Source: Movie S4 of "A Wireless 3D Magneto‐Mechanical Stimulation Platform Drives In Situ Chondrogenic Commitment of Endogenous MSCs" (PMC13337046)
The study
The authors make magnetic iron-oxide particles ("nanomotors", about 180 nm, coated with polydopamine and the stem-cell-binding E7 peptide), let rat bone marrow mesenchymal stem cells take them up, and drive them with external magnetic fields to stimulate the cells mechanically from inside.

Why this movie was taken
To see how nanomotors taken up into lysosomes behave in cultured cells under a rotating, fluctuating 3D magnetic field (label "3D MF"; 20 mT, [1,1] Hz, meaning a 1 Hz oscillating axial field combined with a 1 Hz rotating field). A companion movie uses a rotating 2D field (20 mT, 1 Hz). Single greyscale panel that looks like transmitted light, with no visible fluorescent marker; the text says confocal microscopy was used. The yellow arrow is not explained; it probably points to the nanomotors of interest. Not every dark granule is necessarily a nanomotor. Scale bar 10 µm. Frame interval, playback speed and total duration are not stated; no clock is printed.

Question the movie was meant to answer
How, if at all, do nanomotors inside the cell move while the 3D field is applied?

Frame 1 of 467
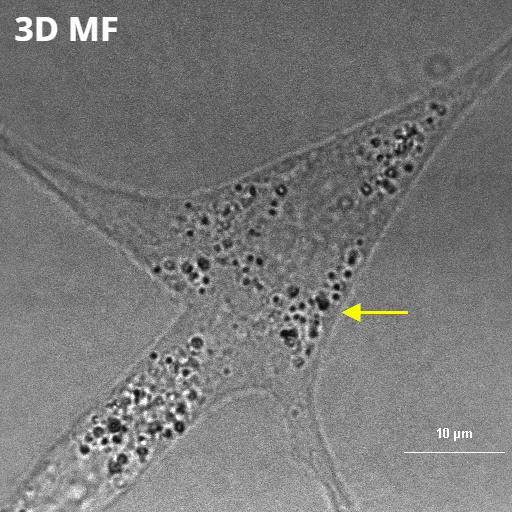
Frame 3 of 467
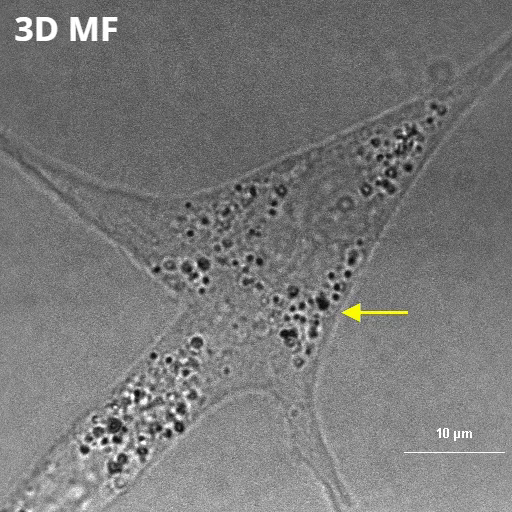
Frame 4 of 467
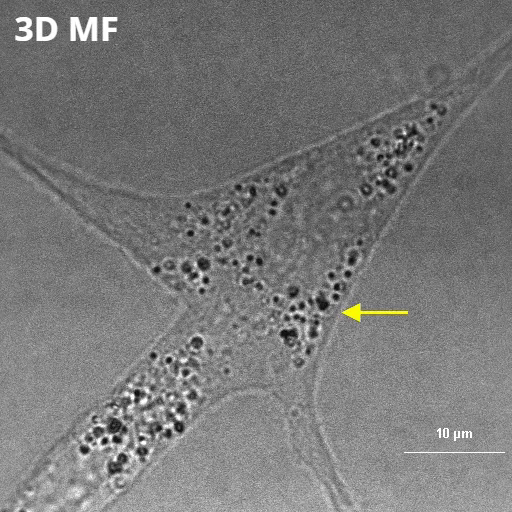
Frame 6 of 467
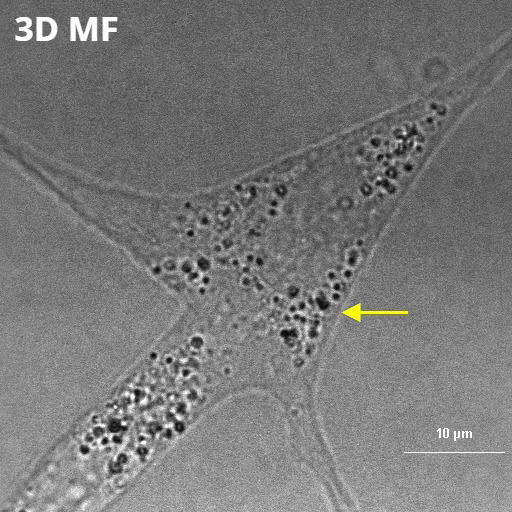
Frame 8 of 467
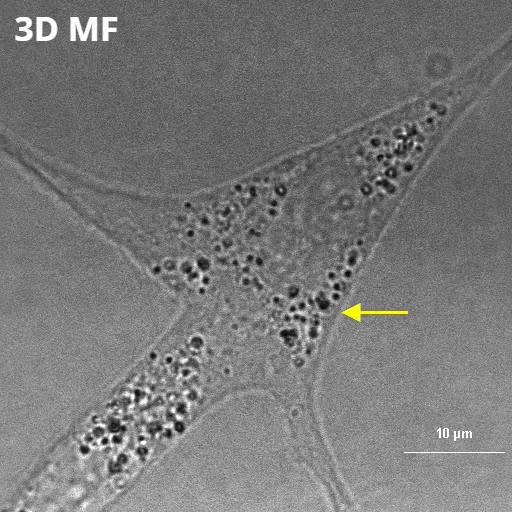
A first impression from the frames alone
A body outside the cell seems to circle on the same beat, with a larger swing than the caged cargo. The notes do not mention this ring. In frames 1, 3, 4, 6 and 8 it appears to go round a small loop (one side, then the next, then the opposite side, then back), roughly 0.3 to 0.5 µm in radius by eye. That is close to one turn in the 7.6-frame beat of the loaded lysosomes. Between frames 399 and 400 it also jumps by about half a micrometre, while the granules inside the cell barely move. It drifts by about 1 µm toward the cell over the movie. If it is a nanomotor aggregate on the dish, on a thin membrane strand or on debris, it is an uncaged or softly tethered control inside the same field of view. It could give the field phase and the sense of rotation, and it could show how strongly the cytoplasm limits the lysosomes. Its identity is a guess. Its apparent position could also shift if an out-of-focus body tilts instead of moving.

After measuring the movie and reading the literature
A speck outside the cell rocks, not circles
One blurred speck beside one cell jiggles randomly within about half a micrometre, and in roughly the first half of the movie it also rocks back and forth along a nearly straight line once per magnetic-field beat instead of circling; why it does so is untested.

The question was whether a blurred ring in the medium beside the upper process circles on the beat of the loaded lysosomes, making it an uncaged reference. It cannot be settled what the body is: there is no field-off record, iron marker or z-stack, and there is one body in one movie. The only comparable body, in the 2D-field movie, shows no lateral beat, although a 0.13 µm beat would have been missed about four times in ten.

The ring is real and moves. Frames 1 to 8 trace a loop about 0.4 µm in radius, but that is not the repeating motion. Of 61 beats, 8 turn clearly one way and 8 the other, fewer than confined random motion would produce. Most of the movement is random: steps average 0.32 µm and displacement levels off within a few frames, as for a body on a soft tether.

Under the jiggle there is a beat-locked part. At the granules' frequency, chosen in advance, the ring rocks by 0.13 µm over the whole movie in two trackers (p about 1e-6, first of 220 frequencies). It is concentrated early: frames 1-240 give 0.24 by 0.02 µm, a near-straight line, windows starting after about frame 160 show none, and the last 117 frames show only a weak signal (p 0.014). The loss roughly coincides with a small dark spot and strand appearing at the ring's lower rim. Quiet granules nearby, most edges and blank medium do not beat, so this is not camera shake.

Is it displacement or tilt? Inner and outer parts of the ring shift equally, which favours displacement; but the ring also becomes lopsided on the beat in frames 1-240 (p 3e-7), which fits tilt or changing background. Both stay open.

The swing exceeds that of all 4 granules measured by centroid, by about 2 to 30 times, so it is no clean measure of how strongly cytoplasm restrains cargo. The reported half-micrometre jump is about 0.1 µm or less.

So the first reader was right about a shared beat and a larger swing, and wrong about circling and the jump. The source text and legends read do not mention this body; its figures were not available. Field-driven endosome chains at 1 Hz and tethered-bead fluctuations are established. What remains is one intermittent, unexplained case of a known behaviour.

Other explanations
1) Random motion alone, apparent beat by chance: about 3%. It explains the frame 1-8 loop and the beat-free windows, not the locked part (p about 1e-6 whole movie, no window selection).
2) Iron-free body pulled by a strand or local flow from magnetic material: about 25%. For: the beat is lost around the time a small dark spot and strand appear at the ring's lower rim. Against: tip granules and visible strand show no beat. The S3 body argues only weakly against bulk flow (different field and dish).
3) Out-of-focus chain that tilts, shifting its image: about 35%, overlapping with the magnetic reading. For: beat-locked lopsidedness (p 3e-7, frames 1-240) and a second-moment change (p 0.002); weak radius change (p 0.004-0.005). Against: inner and outer parts shift equally, and lopsidedness is not significant over all frames (p 0.065).
4) Stage or camera shake: <2%; edges move at most about 0.002 µm.
5) Tracker pulled by cell granules: <2%; two trackers agree to 0.39 px median and the half facing away from the cell alone gives the same beat.
6) Circling with the field: about 3%; minor axis 0.02 µm. The upper-half tracker gives a somewhat fuller path (x and y 161 degrees apart).

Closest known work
Nearest: PMC2850365 (opened, passages): chains of magnetic endosomes oscillated in cells, 1 Hz shown, with amplitude and phase lag used for rheology. Same: field-locked motion read by amplitude and phase. Differs: intracellular and many chains (120 in intact cells). Left as new: only one extracellular body with linear, intermittent rocking in the same view.
PMC4180755 (opened, passages): fluctuations of a tethered magnetic microsphere give force; same tethered-bead physics, DNA tether in vitro.
PMC12909937 (opened, passages): magnetic nanomotors rotating in lysosomes; no extracellular reference body in those passages.
PMC4728338 (opened, passages): rotating magnetic wires as cytoplasm rheometers; no extracellular control in passages searched.
PMC13337046 (opened, passages): source of this movie.
PMC2773925 (opened, search words not matched; abstract only): magnetic twisting of cell-surface beads.

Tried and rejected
The gradient radial-symmetry tracker slid onto cell granules in both movies and was discarded. Full-resolution spectral maps ran out of memory, repeated at half resolution. The first template tracker, whose y peak was not at the beat, was replaced. Axial bouncing: weak radius and contrast signals (p 0.002-0.02), not claimed; contrast at twice the beat null. No second harmonic in position (p 0.47-0.74). The irregular companion shows no beat, floor 0.005 µm. My earlier "20-fold" swing ratio to cargo is withdrawn: centroid tracking gives about 2 to 30. The claim that the beat returns at the same phase late in the movie is weakened: frames 351-467 reach only p 0.014 in x.

